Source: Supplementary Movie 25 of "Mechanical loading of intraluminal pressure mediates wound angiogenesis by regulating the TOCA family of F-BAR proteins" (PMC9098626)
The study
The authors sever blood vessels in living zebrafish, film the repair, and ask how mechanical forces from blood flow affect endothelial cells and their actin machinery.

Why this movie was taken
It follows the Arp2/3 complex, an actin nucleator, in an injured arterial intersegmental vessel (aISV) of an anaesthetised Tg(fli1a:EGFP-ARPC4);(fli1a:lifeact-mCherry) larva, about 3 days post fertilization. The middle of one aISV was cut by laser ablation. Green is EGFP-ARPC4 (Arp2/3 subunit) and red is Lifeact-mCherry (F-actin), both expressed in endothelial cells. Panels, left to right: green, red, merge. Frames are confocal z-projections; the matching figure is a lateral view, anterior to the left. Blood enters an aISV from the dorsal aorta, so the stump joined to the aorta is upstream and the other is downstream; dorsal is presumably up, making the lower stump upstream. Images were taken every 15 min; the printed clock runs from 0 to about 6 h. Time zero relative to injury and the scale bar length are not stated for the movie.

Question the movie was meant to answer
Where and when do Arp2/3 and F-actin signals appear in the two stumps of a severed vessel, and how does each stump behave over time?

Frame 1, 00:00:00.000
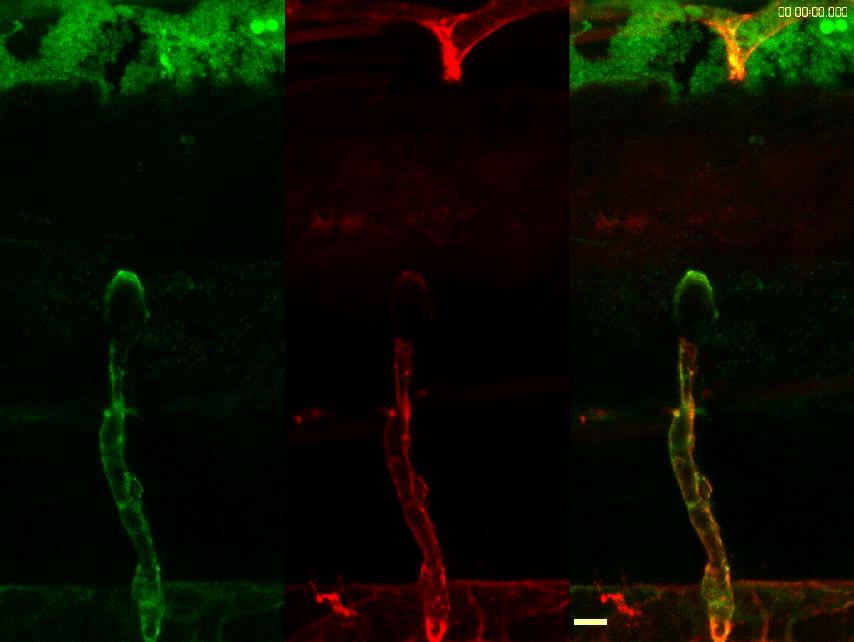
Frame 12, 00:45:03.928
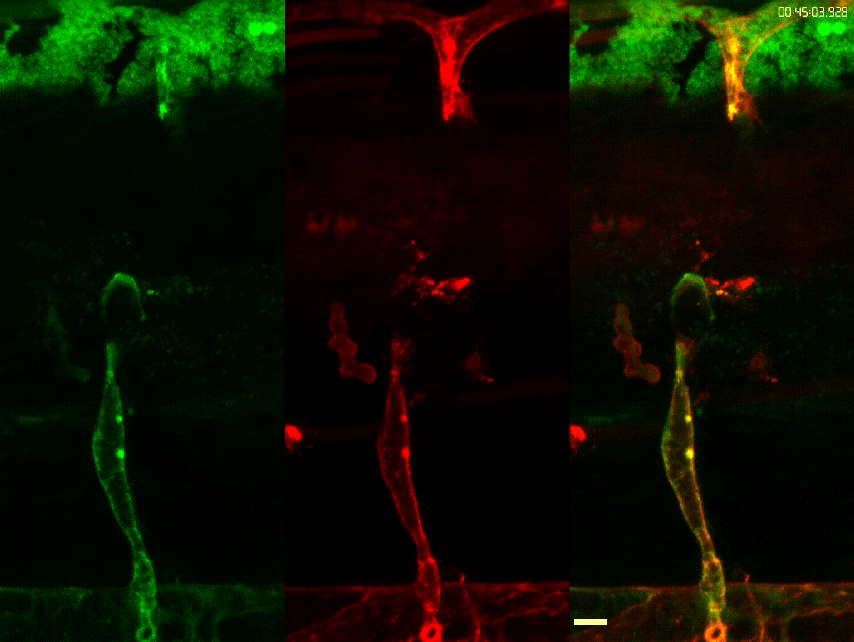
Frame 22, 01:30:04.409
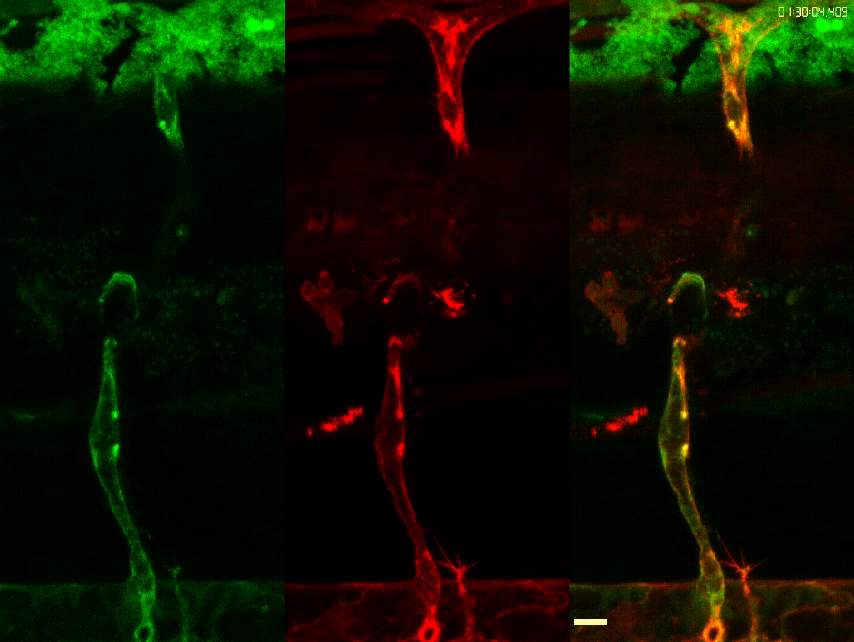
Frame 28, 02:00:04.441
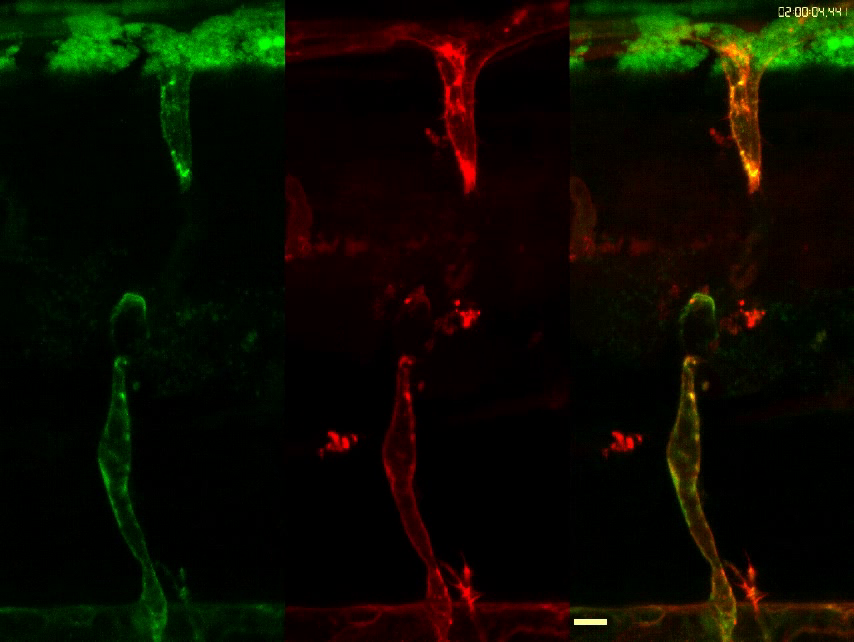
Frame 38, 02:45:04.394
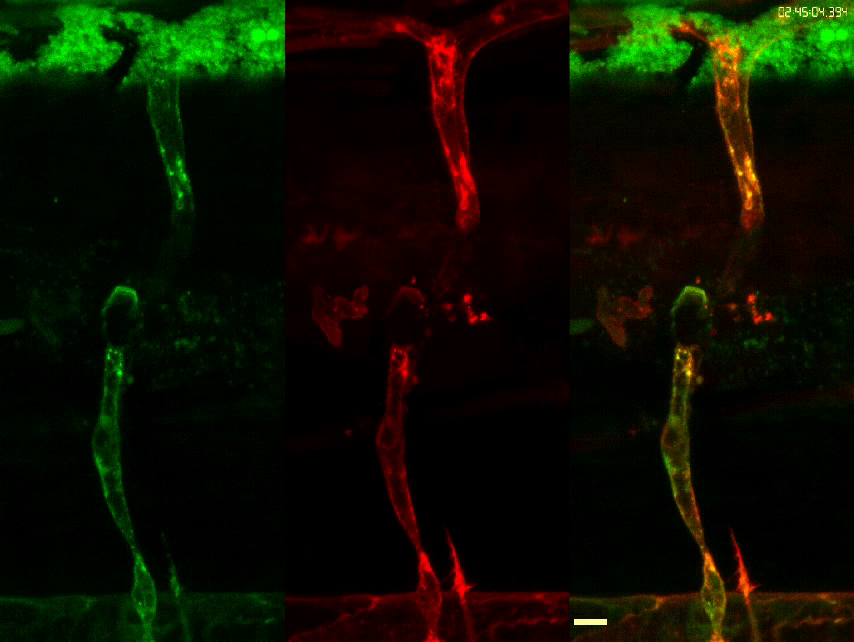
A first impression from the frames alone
Aortic base of the upstream stump narrows, partly reopens, becomes a thread, then reopens. Frames: the base is visibly wide at 0:00. It pinches at 0:15-0:30 while the mid-tube swells, shows paired walls again around 1:15-2:30, thins from 2:45, is threadlike around 4:00-5:15, and regains separated walls at 5:30-6:00. Inference: the inlet may close and reopen repeatedly, so load on the stump would be intermittent. The early mid-tube swelling with a narrow base could be trapped blood. The background treats the upstream stump as simply fed by the aorta. Active constriction, passive collapse, mural cell squeezing and rotation of a flattened tube are all possible.

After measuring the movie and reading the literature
Cut artery's inlet narrows to thread, later widens
In two of five filmed zebrafish larvae, the part of a cut artery's stump next to the aorta shrank until no channel could be seen and then widened again, but whether blood pressure was actually cut off was not tested.

When a zebrafish intersegmental artery is cut, the stump on the aortic side becomes a blind tube. The source study holds that pressure is constantly applied to it and that stretch stops its growth. Is its inlet always open? The deciding tests, a blood tracer, cross-sections, a mural label and an uncut neighbour, are not available here, so what follows concerns shape only.

In the main larva the stretch 6-22 um above the aortic roof starts about 7 um wide, with two walls resolved in 98% of rows. It pinches to 2.7 um at 30 min, relaxes to about 5 um, and from 165 min becomes a thread. At 11 of 11 points from 180 to 330 min no row shows two walls. At the last two points, 345 and 360 min, about half the rows do. Both channels agree, and a bulb just below stays wide, so focus, bleaching and drift do not explain it.

A thread followed by widening was seen in 2 of 5 larvae followed for hours: this one and Movie 22, where walls are merged at 400 min and apart at 450, its final point. Movie 27 narrows by eye without visible reopening; Movies 5 and 20 show no clear thread. It is not a general rule.

The first reader's sequence is right; its meaning, an inlet that closes and makes pressure intermittent, is not shown. Several results speak against it. Neck and mid-tube widths are weakly related (r = 0.24), and thinning starts before the thread. In Movie 22 the tube stays 8.5-9.4 um wide through 350 min while its neck narrows. There the neck is still a thread at 400 min, after the stumps appear joined, so contact does not promptly reopen it. Tracer passes narrow inlets in other larvae, and a hidden channel would still transmit static pressure. The early bulge behind the pinch is one time point.

The likeliest explanation, inferred, is reversible lumen collapse in a segment with little flow. The source shows stumps shrinking and refilling as the heart stops and restarts, and lumens that collapse and reform are known from vessel pruning and fusion. Mural squeezing, endothelial contraction and developmental loss of the aortic link remain open.

Figs 2, 3 and 5 and Supplementary Figs 4 and 6 do not plot the inlet. What is left as new is the setting: the aortic inlet of a cut artery.

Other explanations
1. Mural cell constriction (about 20%). For: most aISVs carry mural cells at 3 dpf; the 30 min pinch is local. Against: nothing direct; the thread lengthens over hours, unlike a fixed ring. Untested, no mural label.

2. Active endothelial contraction (about 10%). For: neck red signal 65-125 against 33-50 mid-tube from 165 min. Against: overlapping collapsed walls and the bright bulb edge would look the same; no bright ring at Movie 22's neck.

3. Developmental loss of the aortic link as a venous sprout arrives (about 10%). For: a neighbouring sprout grows from about 1 h and reaches towards the stump. Against: the first pinch precedes it, and the neck then widens rather than detaches. The sprout's venous identity is inferred.

4. General fall in heart output under anaesthetic (about 8%). For: flow arrest shrinks stumps in the paper. Against: the bulb beside the neck stays wide. Heart rate unknown.

5. Rotation of a flattened tube, or focus or drift (about 7%). For: projections only. Against: 11 consecutive thread points, sharp neighbours, drift out of step.

Trapped blood as cause of the early bulge: one time point, no blood label; untested.

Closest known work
Nearest opened: PMC4401649 (passages): lumens of pruning zebrafish subintestinal vessels collapse, and unicellular segments collapse and reform rapidly with intermittent flow. Same: reversible lumen loss under unsteady flow. Different: developmental pruning or fusion, not the inlet of a cut artery, and faster.
PMC9098626 (source, opened): stump shrinks on heart arrest and recovers on restart; induced, and measured near the tip.
PMC3795766 (opened, passages): lumen collapse followed by loss of an eye vessel; not reversed.
Not opened, abstracts only: PMC6294260 and PMC6737902 (artery-vein remodelling), PMC6971292 (mouse brain precapillary sphincters).
Left as new: the place and setting only, the aortic inlet of a severed artery over hours, in 2 larvae. None of the 5 searches returned this, which is a limited search.

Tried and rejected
Fixed-window and centreline tracing sometimes followed one wall or took in the sprout; replaced by checks. A check failed for Movie 22 at 400 and 450 min (roof mislocated) and was debris-contaminated earlier; profiles and view used instead. Neck-to-mid coupling tested: r = 0.24, not supported. Deflation in Movie 22: mid-tube 8.5-9.4 um through 350 min, not supported. Prompt reopening on stump contact: not supported by Movie 22. Movie 11 as patency test: tracer enters, but in another larva after heart restart, so it does not settle this case and leans against full closure.

